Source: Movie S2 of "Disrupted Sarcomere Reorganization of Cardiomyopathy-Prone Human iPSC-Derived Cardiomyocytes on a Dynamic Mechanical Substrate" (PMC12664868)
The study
The authors culture wild-type and BAG3 knockout human iPSC-derived cardiomyocytes on a shape memory polymer, either unstrained (static) or pre-stretched to 40% strain (dynamic), and compare their myofibrils and beating. Cells attach for 48 h at 30 °C; warming to 37 °C then makes the stretched polymer recover its original shape over several hours.

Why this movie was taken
It is one of four example recordings (two genotypes, two substrates) for motion-tracking analysis of single cells. It should show a wild-type (WTC line) cardiomyocyte on the dynamic substrate, most likely 24 h after recovery was triggered. Single panel, greyscale brightfield, no fluorescent marker. The methods state 41 frames per second for 10 s; the playback timing of this file and its scale are not given.

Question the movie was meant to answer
Does this single cell beat, and if so how often, how regularly, and with what contraction and relaxation motion?

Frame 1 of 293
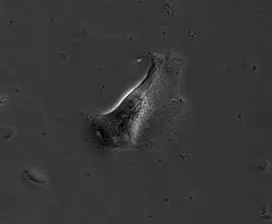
A single cardiomyocyte, isolated from any neighbour, has to generate its own rhythm here. In iPSC-derived heart cells generally, spontaneous membrane depolarisation opens L-type calcium channels, calcium entry triggers further release from the sarcoplasmic reticulum, and calcium binding to troponin lets myosin pull on actin in the sarcomeres. Relaxation follows as SERCA and the sodium-calcium exchanger clear the calcium. Z-discs and focal adhesions pass the force to the substrate, and BAG3, presumably intact in this wild-type cell, helps replace damaged sarcomere proteins. The polymer has probably already finished its recovery, so the recording tests how a cell beats after its support has changed shape, not during the change.

The cell is attached and spread along one long axis, with a thick, granular body, probably rich in organelles and myofibrils, and a much thinner sheet reaching out to one side. Its smooth, inward-curving free edge spans two anchored ends, as expected of a cell under tension between adhesions, while the sheet's corners look pinned too. Brightfield contrast comes from thickness and refractive index, so sarcomeres are not resolved. One frame cannot say whether the cell is resting or contracted, or whether it beats at all; displacement of the granules and free edge will show that.

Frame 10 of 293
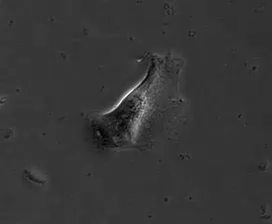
The cardiomyocyte is mechanically quiet over this interval. Its free edge keeps the same curve between the same two ends, the thin sheet stays spread, and the granules of the thick body show no shared shift, only fine texture changes that compression could produce.

The simplest reading is the resting phase between beats, with cytosolic calcium low, few myosin heads pulling on actin, and the membrane perhaps drifting slowly toward its next threshold. The edge still curves inward at rest, so it probably reflects steady tension from the cortex and non-muscle actomyosin bundles held by adhesions, rather than a beat in progress.

A stalled or non-beating cell would look the same, as might a briefly held contraction. The nine frame steps would cover about 0.2 s at the stated acquisition rate if no frames were dropped, less than many pauses between beats in such cells, so this stillness does not yet argue against beating.

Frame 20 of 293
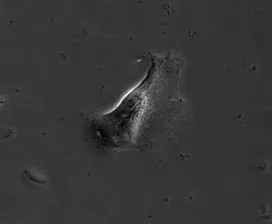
The cardiomyocyte begins its first visible contraction at the very end of this interval. It is still until frame 18; at frames 19 and 20 the thick body slides toward the free edge and the cell's narrow end, reaching about half of a full beat's movement. The middle of the free edge starts to bulge outward with it, which makes the bend just below look sharper, while both ends of that edge and the debris around the cell hold still. Movement confined to the cell argues against stage drift or focus change.

The likely cause is a calcium transient following an action potential: troponin binds calcium, myosin engages actin, and sarcomeres shorten. With the ends held by adhesions, the unattached margin between them is the part that can move. Bunching cytoplasm may push it outward, or a bundle along the edge may tighten and flatten its curve. Much of the force probably becomes tension on the polymer rather than visible shortening. Neither calcium nor sarcomeres are seen here.

The displacement is under 1% of the cell's length, so this remains a tentative onset. A return of the edge and granules to their earlier positions would support a beat.

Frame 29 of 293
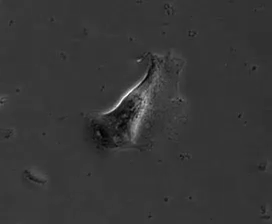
The cardiomyocyte completes its shortening and then starts to relax, which makes the movement at the end of the last interval more likely to be a real beat. Its body keeps sliding toward the free edge and narrow end until about frame 25, a shift of roughly 1% of the cell's length. From frame 26 the body slides back away from the narrow end and the outward bulge of the free edge subsides; by frame 29 about two thirds of the movement has been undone. The return is slower than the onset, and the ends of the edge stay in place.

Slower relaxation is typical of heart cells: SERCA and the sodium-calcium exchanger must clear calcium before myosin detaches and thin filaments switch off. Stretched titin and the anchored cytoskeleton probably help restore length, though none of this is visible directly.

The motion is small, and full recovery is not yet reached. The file has fewer frames than 10 s at 41 per second would give, so durations remain approximate. One beat says nothing yet about regularity.

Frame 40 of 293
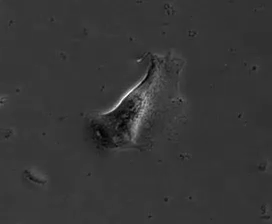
The cardiomyocyte is finishing its relaxation and settling into rest, with no second contraction in this interval. The bright ridge of the thick body loosens into a broader, more granular band over the first several frames, then barely changes, while the bend in the free edge softens a little further. The edge's ends and the sheet's margin stay put, so the cell relaxes internally without letting go of its adhesions.

A fading tail like this fits the last calcium being cleared and the remaining cross-bridges detaching, so that sarcomeres lengthen ever more slowly toward rest. Viscous drag from the cytoskeleton, possibly including microtubules, could also slow this final re-extension. Neither can be separated here, and compression may account for some of the ridge's texture change.

The absence of a rebound gives no sign of an early after-contraction. The cell should now be recovering excitability for its next beat, whose timing will give the first interval.

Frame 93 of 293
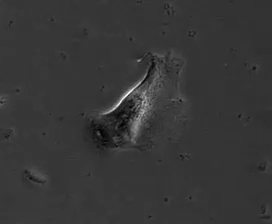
The cardiomyocyte completes a second beat, which supports reading the first as part of a spontaneous rhythm. After a quiet spell it starts to contract at frame 55: the thick body slides toward the free edge and narrow end, the middle of the free edge bulges outward, and both peak near frame 59. About half of the movement is undone by frame 64 and most of it by frame 66, with a faint tail, so the cell is back near its earlier resting state well before the end. In the very last frame the body just begins to shift again.

With no neighbour to drive it, the cell probably paces itself, through spontaneous calcium release, inward currents such as the pacemaker current, or both. The return to nearly the same shape, with the edge's ends still anchored, suggests that its adhesions and elastic elements restore it after each beat.

This beat moves the body about two thirds as far as the first. That could be incomplete recovery of calcium stores or ordinary variation, but compression can also damp small motions. Onsets 36 frames apart suggest roughly 0.9 s at the stated rate, or 1.2 s if this file spans the full 10 s. One interval cannot establish regularity.

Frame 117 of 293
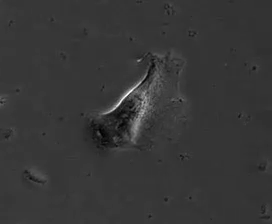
The cardiomyocyte fires a third beat. From frame 93 the ridge of the thick body slides toward the free edge and narrow end and narrows slightly, and the middle of the free edge bulges outward; the movement peaks near frame 98. Relaxation starts at about frame 99, half of the movement is undone by frame 102, and the free edge is back by about frame 105. Only a faint shift of the body remains by the end, so relaxation is nearly complete.

The fast rise and slower fall match the earlier beats. They fit near-synchronous calcium release that switches on many sarcomeres together, followed by slower calcium removal and cross-bridge detachment, though neither is visible. The edge's ends again stay anchored.

Onsets at frames 19, 55 and 93 give two similar intervals of 36 and 38 frames, about 0.9 s at the stated rate or 1.3 s if the file spans 10 s. That favours a steady intrinsic pacemaker over sporadic calcium release, but two intervals remain a thin basis for calling the rhythm regular.

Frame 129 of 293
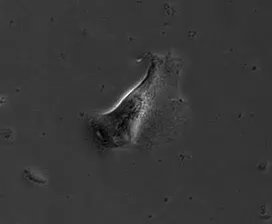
The cardiomyocyte rests between beats. From frame 117 to 127 its free edge keeps the same curve and the ridge of the thick body barely changes, so any remaining relaxation is too small to see. The granules look different at frame 129, but the debris and empty background are redrawn in the same step while the free edge holds its position, which points to compression rather than contraction.

The redraw also removes part of the body's faint leftover shift, so some of the tail after the third beat was compression, and the free edge is the safer guide to late relaxation.

In such a pause, cytosolic calcium is probably low and few cross-bridges are attached, while SERCA has refilled much of the sarcoplasmic reticulum and the membrane may be drifting toward threshold. If the 36 to 38 frame rhythm holds, the next onset should come near frame 130. This stillness fits that timing but does not yet test it.

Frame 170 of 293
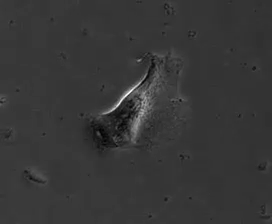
The cardiomyocyte fires a fourth beat on schedule, which strengthens the case for a steady intrinsic pacemaker. From frame 132 the body slides toward the free edge and narrow end, the ridge narrows slightly and the middle of the free edge bulges outward, peaking near frame 138. Half of the movement is undone by about frame 141, and by about frame 149 the cell is close to its resting shape, where it stays through frame 169. The edge's ends remain anchored, and the outer margin of the thin sheet is drawn slightly inward during the beat.

Onset at frame 132 is close to prediction, giving a third interval of 39 frames. Such repetition fits a membrane that drifts to threshold at a similar rate each time, probably coupled to store refilling and spontaneous calcium release; motion alone cannot separate these.

At frame 170 the free edge and body begin to shift again, only slightly. This is probably the start of a fifth beat, 38 frames after the fourth, but one frame is too little to confirm it.

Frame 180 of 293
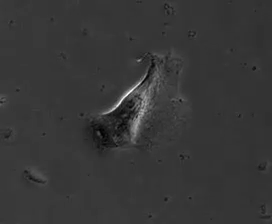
The cardiomyocyte fires its fifth beat, confirming that the slight shift at frame 170 was an onset. By frame 172 the body has slid most of its way toward the free edge and narrow end, the ridge is slightly narrower, and the middle of the free edge bulges outward. The cell holds this shape through about frame 176, then the bulge subsides and the body slides back away from the narrow end. By frame 180 about two thirds to three quarters of the movement is undone. The edge's ends stay anchored, while the sheet's outer margin is drawn slightly inward at the peak.

The brief plateau probably marks the time when calcium still keeps thin filaments switched on and cross-bridges cycling against the adhesions. Easing would begin once calcium removal lets detachment outpace attachment.

Onsets now fall 36 to 39 frames apart over four intervals, near 0.9 s at the stated rate or 1.3 s if the file spans 10 s. With no beat missed or doubled, a steady intrinsic pacemaker is more convincing.

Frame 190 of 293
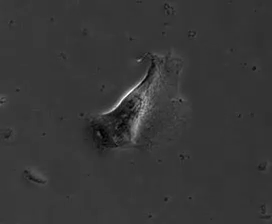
The cardiomyocyte settles back into rest after its fifth beat. The last quarter to third of the movement left at frame 180 shrinks by about half over the next two to four frames. After that the free edge and the body change too little to separate from compression, and the edge's ends do not move.

Most of the visible re-lengthening thus took only about five frames after the plateau, which suggests calcium is cleared and cross-bridges detach without a long residual contraction. No extra twitch interrupts the pause, so there is no mechanical sign of an after-contraction, although a small calcium release could pass unseen. If the pacemaker keeps its 36 to 39 frame interval, the sixth beat should begin near frames 206 to 209.

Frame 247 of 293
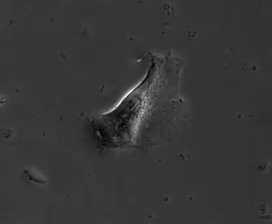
The cardiomyocyte fires its sixth beat close to the predicted time, so the rhythm still looks steady. It rests through frame 207. From frame 208 the body slides toward the free edge and narrow end, the ridge narrows slightly and the middle of the free edge bulges outward, peaking near frame 214. Half of this is undone by about frame 217 and most of it by frame 220, after which the cell stays near its resting shape. The movement is similar in size to the fifth beat and well above the still background.

Between frames 190 and 247 the resting outline and the ends of the edge are essentially unchanged. Repeated loading therefore causes no visible loss of adhesion or lasting shortening, which fits calcium returning near its resting level between beats and elastic elements resetting sarcomere length.

At the same interval of about 38 frames, a seventh onset is due near frames 245 to 248. Frame 247 shows at most a first trace of movement, which is compatible with that timing but does not confirm it.

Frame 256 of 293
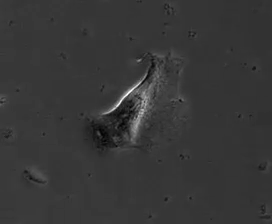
The cardiomyocyte fires its seventh beat, again within the predicted window. Frame 247 is still close to rest. By frames 249 to 251 the body slides toward the free edge and narrow end, the ridge narrows slightly, and the middle of the free edge bulges outward, sharpening the bend below it. The edge stays bulged through about frame 255. By frame 256 the body has slid back about 40% of the way and the edge has begun to ease, so relaxation has started but is incomplete. The edge's ends do not move, and the sheet's outer margin is again drawn slightly inward.

Onsets near frames 19 and 247 enclose six intervals averaging 38 frames, or 0.9 s (roughly 65 beats per minute) at the stated rate, or 1.3 s (about 46) if the file spans 10 s. Such even spacing in an isolated cell favours a stable intrinsic pacemaker over random calcium release, although motion cannot say whether membrane currents or store cycling sets the interval. The body shifts by roughly 1% of the cell's length or less each time, least in the second beat, which suggests broadly comparable activation; the displacement is too small to grade force.

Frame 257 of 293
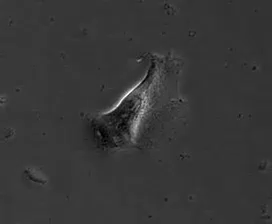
The cardiomyocyte continues to relax in this single step, about 24 ms at the stated rate or 34 ms if the file spans 10 s. The outward bulge of the free edge loses more than half of what was left, and the body slides further back from the narrow end, while the ends of the edge stay anchored. Granules across the body and sheet also look different, but the debris and empty background are redrawn at the same moment, as at frame 129, so their new texture is a compression refresh and not a rearrangement of organelles or myofibrils.

The redraw probably exaggerates the size of the step, because it can release movement that earlier frames had not yet shown. The one at frame 129, in a resting cell, left the body in place, so the direction of this change is believable. The cell is therefore in the late part of its seventh beat, with calcium probably falling and cross-bridges detaching.

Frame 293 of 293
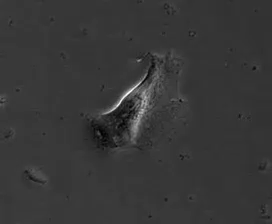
The cardiomyocyte finishes relaxing from its seventh beat, rests, and fires an eighth as the recording ends. By frame 259 the bulge of the free edge has gone, and the edge keeps its smoother curve through frame 284. From frame 285 the body slides toward the free edge and narrow end again and the middle of the edge bulges outward, as far as in the earlier beats, peaking near frame 290. In the last two frames about a quarter of this movement is undone, so relaxation has just begun when the recording stops. The edge's ends stay anchored throughout.

Onset at frame 285 matches the 38-frame rhythm, making seven similar intervals: about 65 beats per minute at the stated rate, or 46 if the file spans 10 s. The cell therefore beats steadily without a neighbour, probably because its membrane and calcium stores recover similarly after each beat. Quick shortening followed by slower re-lengthening fits rapid calcium release and slower clearance. One cell cannot show what substrate recovery or BAG3 contributes.

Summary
An isolated cardiomyocyte paces itself and beats within a largely fixed outline. In such cells generally, depolarisation triggers calcium release, myosin shortens the sarcomeres, and calcium removal lets them re-lengthen; only the motion is visible here. Across the whole movie the cell begins eight contractions, near frames 19, 55, 93, 132, 170, 208, 247 and 285. The last is cut off just as it starts to relax. Each time the thick, probably myofibril-rich body slides toward the free edge and the cell's narrow end by about 1% of the cell's length, and the middle of the free edge bulges slightly outward, while adhesions hold the ends of that edge.

The body is more than half displaced for about 8 of every 38 frames: roughly 0.2 s of 0.9 s at the stated rate, or 0.3 s of 1.3 s if the file spans 10 s. A faint tail follows each beat; part of it is compression. The cell returns to nearly the same resting shape throughout.

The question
The movie answers this well except for absolute time. The cell clearly beats, and regularly: the seven intervals, timed at half-contraction, run from 36 to 40 frames (mean 38, standard deviation 1), with no beat missed or doubled. The rate is about 65 beats per minute at 41 frames per second, or 46 if 293 frames span 10 s. All four example files have 293 frames, so they were probably cut or re-timed alike, which does not settle it.

Contraction is a slide of the body toward the free edge and narrow end, and relaxation is the reverse. Relaxation is slower: the body rises from a tenth to half of its movement in 1 to 2 frames but takes about 2 to 4 frames to lose the first half. The second beat is the smallest, about two thirds of the first, though compression may have damped it. One cell cannot show an effect of substrate or BAG3.

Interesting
The free edge moves outward during contraction, although a cell pulling inward might be expected to hollow it. In other adherent cells, concave edges follow a balance in which the radius equals the tension along the edge divided by the surface tension (PMC8391736). A bundle tightening along this edge would therefore flatten it outward; cytoplasm bunching behind it could do the same. The direction is clear, the cause is a guess. Imaging alpha-actinin along the edge during beats would help.

The contraction looks uneven. Material at the narrow end hardly moves while the body just below it slides toward it, so shortening is concentrated between them; the lower end moves much less than the body, so the part between is probably stretched. Stronger or better aligned sarcomeres near the narrow end could explain this. I am moderately sure of the pattern, less of the cause. Tracking labelled Z-discs along the cell would test it.

Most of the force may load the polymer, since the ends barely move. The thin sheet's outer margin is drawn slightly inward in seven of eight beats, by about a quarter of the body's shift, while debris around the cell mostly stays still. The sheet is probably pulled by the body, but it could contract weakly itself, and the motion is near the limit of this compressed file. Traction force microscopy on a bead-coated gel of similar stiffness, with paxillin imaging, would separate these.

The free edge stays curved inward between beats, which suggests steady tension from non-muscle actomyosin, though adhesion geometry or residual cross-bridges could contribute. Blocking sarcomeric myosin with mavacamten, then separately inhibiting ROCK, while tracking resting curvature would help distinguish them.

